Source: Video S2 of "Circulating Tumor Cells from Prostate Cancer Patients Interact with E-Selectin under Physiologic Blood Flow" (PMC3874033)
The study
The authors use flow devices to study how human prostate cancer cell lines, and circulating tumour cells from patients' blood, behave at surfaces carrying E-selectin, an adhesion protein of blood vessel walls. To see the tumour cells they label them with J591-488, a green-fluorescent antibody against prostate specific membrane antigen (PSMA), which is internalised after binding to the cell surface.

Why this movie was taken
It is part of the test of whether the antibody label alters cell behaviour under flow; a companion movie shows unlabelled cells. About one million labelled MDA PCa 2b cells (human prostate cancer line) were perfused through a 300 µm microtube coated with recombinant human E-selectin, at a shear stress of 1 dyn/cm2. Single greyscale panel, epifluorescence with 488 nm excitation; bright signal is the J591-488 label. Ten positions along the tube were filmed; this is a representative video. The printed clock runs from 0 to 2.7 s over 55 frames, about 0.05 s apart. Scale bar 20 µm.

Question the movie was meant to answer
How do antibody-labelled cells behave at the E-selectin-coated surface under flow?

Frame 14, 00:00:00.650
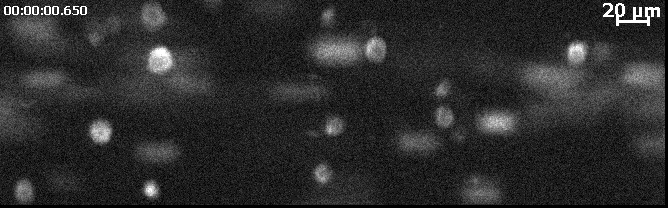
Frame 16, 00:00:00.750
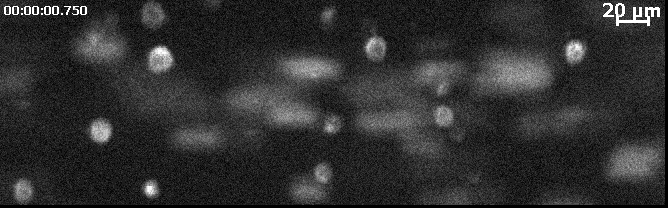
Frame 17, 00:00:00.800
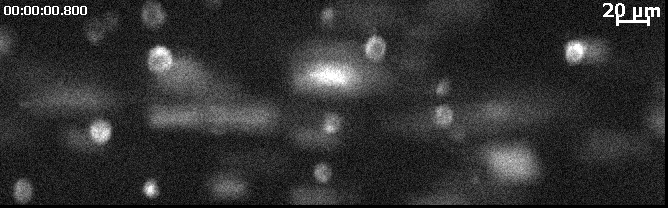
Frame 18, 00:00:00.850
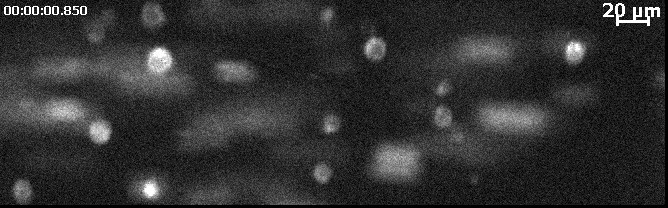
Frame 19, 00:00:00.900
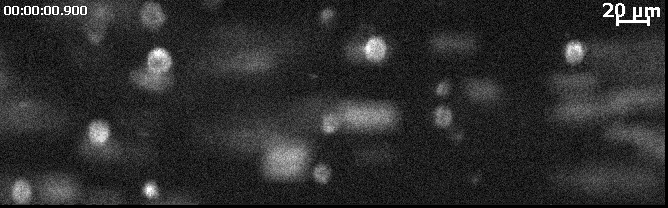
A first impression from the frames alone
A J591-positive speck far smaller than a cell creeps downstream at a cell-like rate, while a second speck stays fixed. Seen: one faint speck roughly 2 µm across holds its place until about 0.65 s. It then lies progressively farther downstream, about 7 µm in total by 2.2 to 2.45 s (roughly 4 µm/s, read by eye). A second speck near the patchily labelled cell is in the same place within about 0.5 to 1 µm from frame 2 to about frame 51. Inference: the fixed speck is an internal reference that excludes stage drift directly. The moving one may be a PSMA-bearing vesicle or cell fragment rolling or slipping on E-selectin by itself. Prostate cancer cells are known to shed large PSMA-positive vesicles. If such particles carry selectin ligands they would be captured along with the cells, and could be a label-positive background in capture devices. It could also be a dim cell mostly out of focus, or debris dragged along the wall. The notes do not mention either speck.

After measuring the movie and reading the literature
Faint creeping speck: dim cell or cell fragment
One faint spot really does creep along the E-selectin-coated tube at a cell-like speed, but it is the bright part of a dimmer body several micrometres wide, and the movie cannot tell whether that body is a small weakly labelled cell or a piece of one.

What cannot be tested comes first. This movie has no nuclear, membrane or bright-field image of the speck, and no selectin-free control. Its identity and its dependence on E-selectin are open.

What is seen is one faint body that moves. It was fitted in 55 of 55 frames and travels 8 µm downstream at 3.35 ± 0.16 µm/s: almost still for 0.6 s, then creeping, then jumping about 5 px over frames 40-42. A fixed speck moves 0.03 ± 0.10 µm/s, so the stage did not drift. A separate census finds the body in 9 of 9 windows at 3.26 µm/s.

The first reader's size is too small. The core is about 4.8 µm wide at half maximum, within a dim outline of 8-9.5 µm, blur included. Against this, the fixed speck is as long along the flow, 4.8 µm, so the core is clearly wider only across it. The core lies on one side of the outline in 5 of 5 windows through frame 43 and on the other in 2 of 2 afterwards. I infer that the body turned. The shift, 3.0 px, exceeds that of three control bodies, but one of those shifted 2.2 px.

Two readings fit. The paper's Fig. S1 shows MDA cells with one bright PSMA cap on a faint rim, so a dim small cell would look like this. I give that 50%. A fragment or large vesicle gets 35%. In its favour, the body is the smallest of seven movers seen throughout (4.8 µm against 7.2-12.7), gives 10-16% of the light of three well-labelled bodies, and none of nine slow bodies in the evenly lit part of the unlabelled movie is as small. I had cited three other dim rollers as a series; none of the three is clean, and I withdraw that.

The body is probably wall-bound: three small specks in the unlabelled movie run 18-41 times faster. That E-selectin is the bond is inferred from the authors' cell controls.

The nearest paper is the source, which reports the rolling of labelled cells. Prostate tumours shed PSMA-bearing vesicles of 6-20 µm and oncosomes of 1-10 µm, but I found no report of one rolling on E-selectin. 'Already known' refers to the leading reading only.

The decisive test is a nuclear and membrane dye in the same field, then labelled cell-free medium over E-selectin and bare tubes, with and without calcium.

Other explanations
1. PSMA-positive large vesicle, bleb or cell fragment of about 4-8 µm, bound to E-selectin by itself. About 35%. For: smallest moving body among the 9-of-9 tracks (1 of 7 movers), low light, no S1 roller as small; such vesicles exist. Against: dim rim of cell-like extent, capped label as in whole MDA cells; no nuclear stain either way. A wholly 2 µm particle is disfavoured.

2. Small object or dim cell out of focus. About 8%. For: near the side of a curved wall; along the flow it is no wider than the fixed speck. Against: edge cell on the same side looks sharp; plain blur would not give an off-centre core that changes sides.

3. Non-specific debris stuck to the wall and slipping. About 6%. For: no selectin-free movie. Against: 18-41 times slower than three S1 specks, with pauses.

4. Drift, codec or noise. Under 1%: two fixed references, 55 of 55 fits.

Side idea: a passing near-wall cell caused the jump. One of one jump follows a bright cell within about 20 px at frame 40, but step size shows no relation to streak brightness (r = -0.01, p = 0.54; coarse proxy, no positive control). Not supported.

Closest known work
NEAREST: PMC3874033 (source, opened): same movie, labelled MDA cells rolling on E-selectin. Left as new only if the body lacks a nucleus: a PSMA-bearing fragment rolling by itself, which is untested.

PMC7958848 (opened by keyword): large vesicles in castrate-resistant prostate cancer patients, mean 9.8 µm (6.3-20.4), some PSMA-positive, 1.9 times as frequent as CTCs. Same object class as rival 1; fixed slides; searching for 'selectin' returned no passage.

PMC4484459 (opened by keyword): large oncosomes of 1-10 µm shed by prostate cancer cells; no selectin rolling in the passages read.

PMC5607152 (opened by keyword): review of vesicle attachment by PSGL-1 to P-selectin and by phosphatidylserine; no E-selectin rolling of tumour vesicles in the passages read.

PMC4322988 (opened by keyword): prostate cancer cells rolling in coated tubes at 1 dyne/cm2; whole cells.

Not opened, abstract only: PMC5922396 (CTCs and tumour vesicles counted together), PMC5349612 (rotation tracking of rolling cells).

My eight searches returned no paper showing a tumour vesicle or fragment rolling on E-selectin.

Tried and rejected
Drift: rejected. A 2 µm particle: disfavoured. Freely dragged particle: unlikely. A series of dim rollers: withdrawn, 0 of 3 clean. Resolution in both axes: narrowed to across the flow. Jump driven by passing cells: no correlation. Failed methods: S1 blob detector gave streak noise; first S3 census tracked noise peaks of 8-13 grey levels, replaced with a higher threshold; S3 cut detector found nothing in a stitched movie; Gaussian fits failed on large cells; the offset test is unreliable for halo-free specks.

